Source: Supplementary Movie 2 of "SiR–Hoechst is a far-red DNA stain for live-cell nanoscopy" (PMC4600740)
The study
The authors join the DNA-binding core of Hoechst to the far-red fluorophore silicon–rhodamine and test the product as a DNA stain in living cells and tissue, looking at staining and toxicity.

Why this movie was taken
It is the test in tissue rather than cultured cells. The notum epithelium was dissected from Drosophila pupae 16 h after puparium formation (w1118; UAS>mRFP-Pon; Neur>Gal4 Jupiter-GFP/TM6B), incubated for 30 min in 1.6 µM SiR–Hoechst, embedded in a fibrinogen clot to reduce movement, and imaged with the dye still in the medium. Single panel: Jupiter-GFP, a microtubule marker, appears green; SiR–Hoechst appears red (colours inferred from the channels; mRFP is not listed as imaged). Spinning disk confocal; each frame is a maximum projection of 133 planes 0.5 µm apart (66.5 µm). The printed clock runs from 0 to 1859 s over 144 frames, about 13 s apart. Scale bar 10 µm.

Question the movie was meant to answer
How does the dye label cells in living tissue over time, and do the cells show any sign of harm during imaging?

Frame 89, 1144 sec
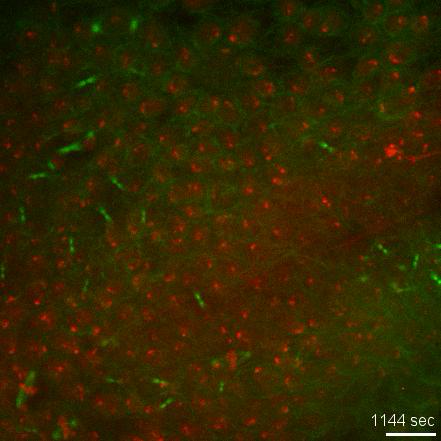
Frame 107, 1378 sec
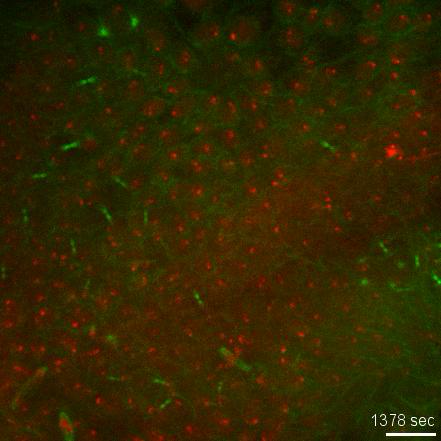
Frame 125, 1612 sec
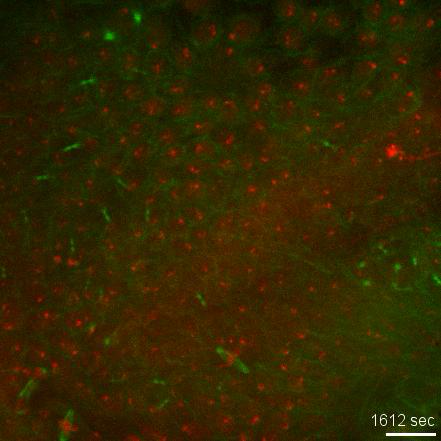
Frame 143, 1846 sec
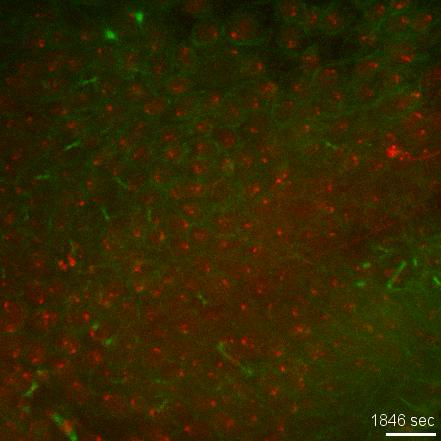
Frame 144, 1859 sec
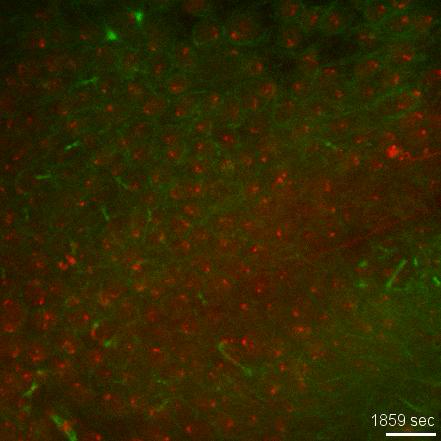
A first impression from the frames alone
The latest anaphase leaves stained DNA strung between the poles, with no compact daughter masses. Seen: the SiR–Hoechst-labelled plate opens from about 1716 s, yet at 1859 s a continuous strand still joins the poles. Kinetochore-fibre Jupiter-GFP has faded, and poles part at about 0.6 µm/min, against about 1.6 µm/min in the central cell. Known: light-excited SiR–Hoechst causes anaphase bridges in human cells (PMC10509460). Inference: sister chromatids may be held by unresolved catenation or damage, with the bridge resisting elongation. It could instead be slow arms, and the movie ends before showing which.

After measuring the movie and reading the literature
Last dividing cell is slow to separate chromosomes
In a dye-stained fly tissue, one cell of five measured was clearly slower than the other four at separating its DNA and pulling its two ends apart, and the film stopped before showing whether it was stuck, as the same dye under light is known to cause in human cells, or only slow.

The controls that would settle the cause do not exist here: no undyed, unlit or dye-only notum, no histone or kinetochore marker, and no end to this division. What can be tested is whether the cell is unusual among its neighbours. One of five measured anaphases is.

I straightened five spindles and followed DNA and microtubules along each. In four cells the plate splits, its old position empties, and poles part at 1.41-1.58 µm/min in the two minutes after onset. In the target they part at 0.41 µm/min, slowing to 0.19, and about 30% of the plate's red signal is still at the old position. The DNA spread relative to spindle length, which tilt should not change, is 0.17 against 0.33-0.40.

Several measurements weaken this. Shifting onset two frames earlier raises the target to 0.64; four frames earlier it overlaps the others. By net elongation from metaphase, nearly the published formula, it is about half the others' rate, not a quarter. At matched spindle length its midzone DNA is within the range of the other cells, although at matched extension it is the highest. Its total red falls to about half its metaphase value, so some DNA may be out of view or bleached. The residual signal is faint, near the top tenth of random patches.

The first reader's strand also needs correcting. The line reaching both poles is mainly Jupiter-GFP. Red dye follows it in the upper-left half and middle; the lower-right half has no net red. A DNA link to both daughters is not shown.

A 2023 study, opened here, found that far-red light on SiR–Hoechst tangles chromosomes and slows spindles in human cells, while dye without that light does not cause the bridges. This explant had 1.6 µM dye and dense, frequent stacks, so the explanation is plausible, at about 40%. Ordinary slowness, general light or explant damage, and depth effects share most of the rest. Four of five cells under the same dye and light divided normally. I first thought that clearing slowed progressively from cell to cell; that order changes with threshold and background, and I withdraw it.

The source paper says this tissue was imaged 'without detectable signs of phototoxicity'. Its only figure of the experiment, Supplementary Fig. 2, is a still of earlier divisions; Fig. 3 is HeLa at 4.8-minute intervals. The one HeLa anaphase fully in view is clean, but is not a fair control. Two searches found no such report in fly tissue. What is new is one possible case, with cause and mechanism untested.

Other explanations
1. Slow but otherwise normal separation (20%). For: at matched spindle length E's midzone DNA is like C's; D shows stretched chromatin before clearing; only about 2 min are filmed. Against: E decelerates rather than picks up, and its DNA spread lags at matched extension.

2. General damage from 488 nm light, GFP, explant stress or hypoxia, slowing the spindle with no DNA link (20%). For: latest of the five; both movements slow together. Against: nothing here excludes it; D at 20 min has normal speed.

3. Depth effects: tilt, or a daughter mass dim or hidden in the projection (12%). For: no mass near the lower-right pole, total red down to about half, A's lower mass dim for several frames. Against: spread over length, unchanged by uniform tilt, is 0.17 against 0.33-0.40.

4. The leftover red is an overlapping interphase nucleus or colour bleed (8%). For: weak, within the random-patch range. Against: axis-aligned, and more than the bleed in A-D; it could not explain the pole speed.

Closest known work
Nearest: PMC10509460 (opened; passages). Same: dye, spinning-disk imaging, DNA left between poles, slowed spindle. Differs: four human lines, H2B and tubulin markers, light and dye controls, many cells, 3D pole distances. It says the 2015 paper's 5 min interval may explain why no defects were seen; the passages read do not discuss the fly movie. Left as new: one possible instance in an insect epithelium, in the dye's first tissue movie.

PMC5962532 (opened; passages): the dye causes DNA damage responses and G2 arrest in human cells; warns that normal-looking segregation is not proof of safety.

PMC3080273 (search listing only): anaphase B in fly S2 cells and embryos. Two searches found no report of SiR–Hoechst toxicity in fly tissue.

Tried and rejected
DNA strand continuous between both poles: not supported in the lower-right half. Progressive slowing across cells A to E: my own earlier reading, withdrawn because threshold and background choice change the order. A four-fold match to the human rates: withdrawn, about two-fold by nearly their formula. Tilt alone: disfavoured by the spread/length ratio. Duplicate frames: none. Hand-seeded tracking: a second tracker gives the same plateau. Bleaching alone cannot alter pole speed. The last lower-edge cell starts to change too late (frames 141-144) to test a repeat.

